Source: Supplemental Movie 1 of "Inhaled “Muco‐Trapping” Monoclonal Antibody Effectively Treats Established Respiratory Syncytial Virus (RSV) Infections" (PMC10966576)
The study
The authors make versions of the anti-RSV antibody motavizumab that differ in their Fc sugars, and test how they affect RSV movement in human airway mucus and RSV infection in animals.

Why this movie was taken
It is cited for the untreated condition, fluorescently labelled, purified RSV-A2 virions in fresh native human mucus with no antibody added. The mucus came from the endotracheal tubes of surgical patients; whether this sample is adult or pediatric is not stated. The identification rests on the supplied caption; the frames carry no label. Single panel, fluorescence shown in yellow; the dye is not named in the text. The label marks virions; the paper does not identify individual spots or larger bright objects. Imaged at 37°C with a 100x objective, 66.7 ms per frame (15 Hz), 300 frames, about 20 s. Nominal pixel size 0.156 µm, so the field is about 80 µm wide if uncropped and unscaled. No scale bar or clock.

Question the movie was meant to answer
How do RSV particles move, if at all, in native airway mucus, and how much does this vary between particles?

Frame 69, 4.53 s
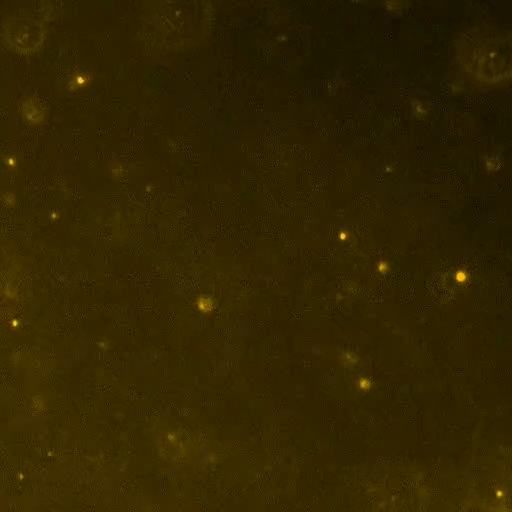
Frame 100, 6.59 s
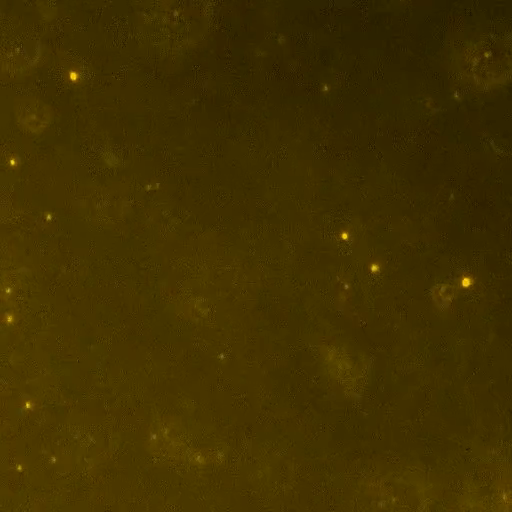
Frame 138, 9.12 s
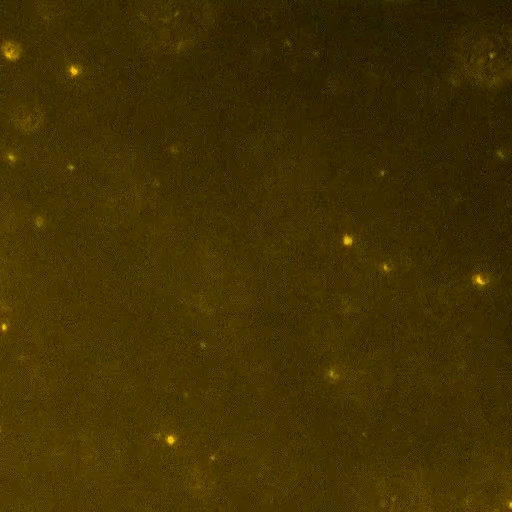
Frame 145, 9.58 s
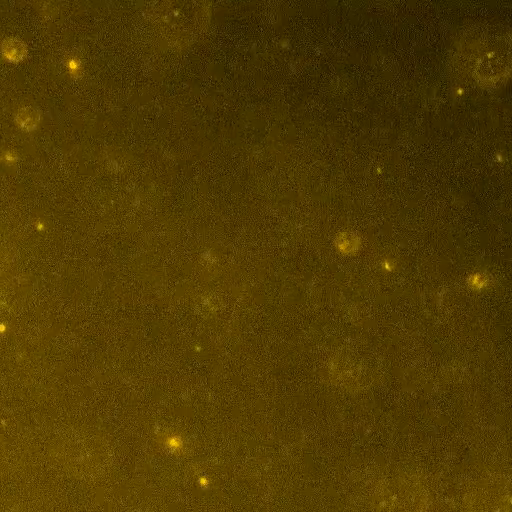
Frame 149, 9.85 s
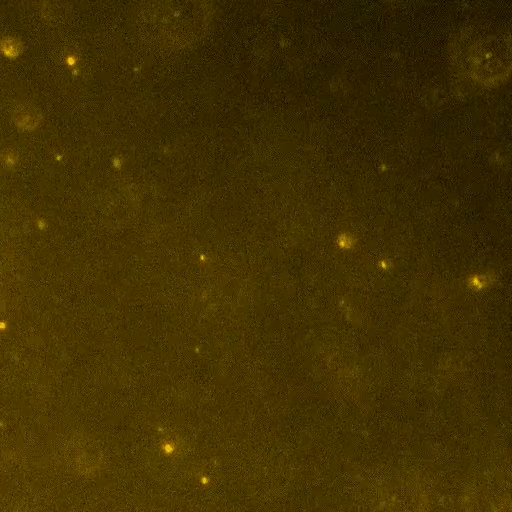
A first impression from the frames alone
A dim particle jitters quickly but stays within about 2 µm for 12-15 s, as if tethered or in a micrometre-scale cage. Seen: a faint compact point recurs at almost the same place at 4.53-5.66, 7.92-11.91, 13.44-14.97, 16.44-17.04 and 17.97-19.90 s. By eye from the sheets, and on the nominal scale, its positions fill only about 2 x 2 µm. Yet it can shift roughly 0.7-1 µm within half a second. Inference: at the tenfold slowing given in the notes, free diffusion would typically carry it about 4 µm in 15 s and often out of focus, so its spread seems to level off. A plateau near 1 µm would exceed the 100-500 nm pores cited in the summary. It would suggest a flexible tether (mucin, DNA or IgG-mucin link) or a large soft pocket rather than tight mesh. A dim point is more likely a single virion than the bright bodies are. Main doubt: it fades several times, so different virions could be seen in turn.

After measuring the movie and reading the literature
A jittering virus spot that stays local
One faint, probably viral spot in untreated airway mucus jitters quickly yet stays within a patch of about 2-3 micrometres for most of a 20-second movie, which rules against free diffusion but can be explained by ordinary hindered motion in mucus without any tether or cage.

The test that would show a tether (DNase, mucolytic or IgG depletion) cannot be run, and the test for a cage came out undecided: simulated subdiffusion without any cage fits this particle about as well.

What is seen is one faint particle. It was detected in 225 of 267 frames, and in all 7 gap intervals tested its defocused disc outshines 29 or 30 of 30 control sites. So it is very probably one particle throughout, which answers the first reader's main doubt. Its trimmed spread is 2.3 x 1.6 um and its full range 3.5 x 2.4 um. It moves 0.72 um in half a second, as reported.

It does not spread like a free particle. MSD is linear to a third of a second (D 0.28 um2/s) but only 1.5-2.6 um2 at 8-10 s. Matched free simulations are rarely as compact (P about 0.015), although frames 34-87 alone do not reject free diffusion (P=0.40). The particle was picked by eye among 31 long mobile tracks, so the pooled count matters more: 3 of 31 in Movie 1 and 4 of 19 in Movie 3 have P<0.01, 7 of 50 in all, against 0.4-1.0% in synthetic free movies passed through the same linking and selection. Movie 2 has 0 mobile long tracks and cannot be compared.

That excess does not show wells. Scale-free subdiffusion with exponent 0.7 and no cage gives 13% at P<0.01 and 31% at P<0.05; the data give 14% and 28%. For this particle, exponent 0.6-0.7 with full-frame blur fits most statistics, and a fixed spring fits all six only if blur is small. Exposure time is not known to me. I therefore read it as ordinary hindered motion in a viscoelastic gel (about 0.5), with a soft well possible (0.3) and free diffusion by luck less likely (0.2). Mechanism is inferred throughout, and tether against pocket is untested.

Such behaviour is known. Beads in endotracheal-tube mucus show Brownian, fractional and hopping modes (PMC9217165); cervicovaginal mucus is viscous at short and more elastic at long times (PMC2627937); tracheal mucus pores reach 1.5 um (PMC3517622). The source paper reports mobility as Deff and percent fast-moving, and Supplementary Figure 1A shows a 'Mobile RSV' trace just 2.5 um wide. What remains is one measured RSV example of a known kind.

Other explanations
1) Bounded soft well (tether or micrometre pocket). A fixed-centre spring without blur fits all six statistics (P 0.41-0.90), with full blur it fails the lag correlation (P<0.001). The call for it is therefore tied to an exposure time that I do not know. Tether and pocket cannot be told apart. About 0.3 for any well; a tether specifically is untested. 2) Free diffusion by luck: 0.2 for this particle, since it was picked by eye and 31 mobile long tracks exist. Unblurred, it still fits early steps (lag-5 P=0.58) but fails Rg (P=0.002 scaled to the first step; 0.015 scaled to D). 3) Subdiffusion with exponent 0.85: unblurred P 0.055-0.15 for the long-lag statistics except lag-5 P=0.996; blurred 0.009-0.16 for MSD ratios. Part of the main reading. 4) Different virions in turn: 0.05 after the disc test. 5) Stage drift: below 0.02. 6) Tracking noise: below 0.02; the top-D Movie 2 tracks have one-frame MSD up to 0.068 um2 but mostly 0.003-0.04, and stay near still at long lags. 7) Objects in out-of-focus halos: one cluster in each of Movies 1 and 3 excluded; the target has no halo. Virion or aggregate: not decidable.

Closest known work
Nearest, PMC9217165 (opened, passages): beads in endotracheal-tube airway mucus classed as Brownian, fractional Brownian or hopping, with influenza virus also analysed. Same mucus source and the same kind of subdiffusion as my best reading; differs in particle, and no micrometre-wide single-virion well is noted in the passages read. PMC2627937 (opened): 100-500 nm beads in cervicovaginal mucus, viscous at short times and more elastic at long times, lowest modulus 1.0 mPa for 200 nm beads. PMC6764938 (opened): HSV sorted as free, immobilized, few subdiffusive; spring-well model for bound virions. PMC3517622 (opened): pig tracheal mucus pores 80-1500 nm, virus mostly subdiffusive. PMC3842836 (opened): nothing relevant in passages. Left as new: only an RSV example in human airway mucus with its long-lag slowing measured.

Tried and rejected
Went against the cage reading: subdiffusion simulations with blur fit this particle, and exponent 0.7 reproduces the pooled counts; my earlier argument that step correlations exclude exponent 0.7 holds only without blur and is withdrawn. No clean plateau. Frames 34-87 alone fit free diffusion. x restoring slope not significant. Position kurtosis cannot separate spring from box. Peak brightness follows display background, so it cannot identify the particle. First pooled count 7 of 37 in Movie 1 was inflated by halo spots; now 3 of 31. Depth confinement: free runs stay within 3 um depth in 7.7% at D 0.28, but focal depth is uncalibrated. Repeated frames: none exact. Not possible here: DNase, mucolytic or IgG depletion; exposure time; pooled simulation with blur not run.

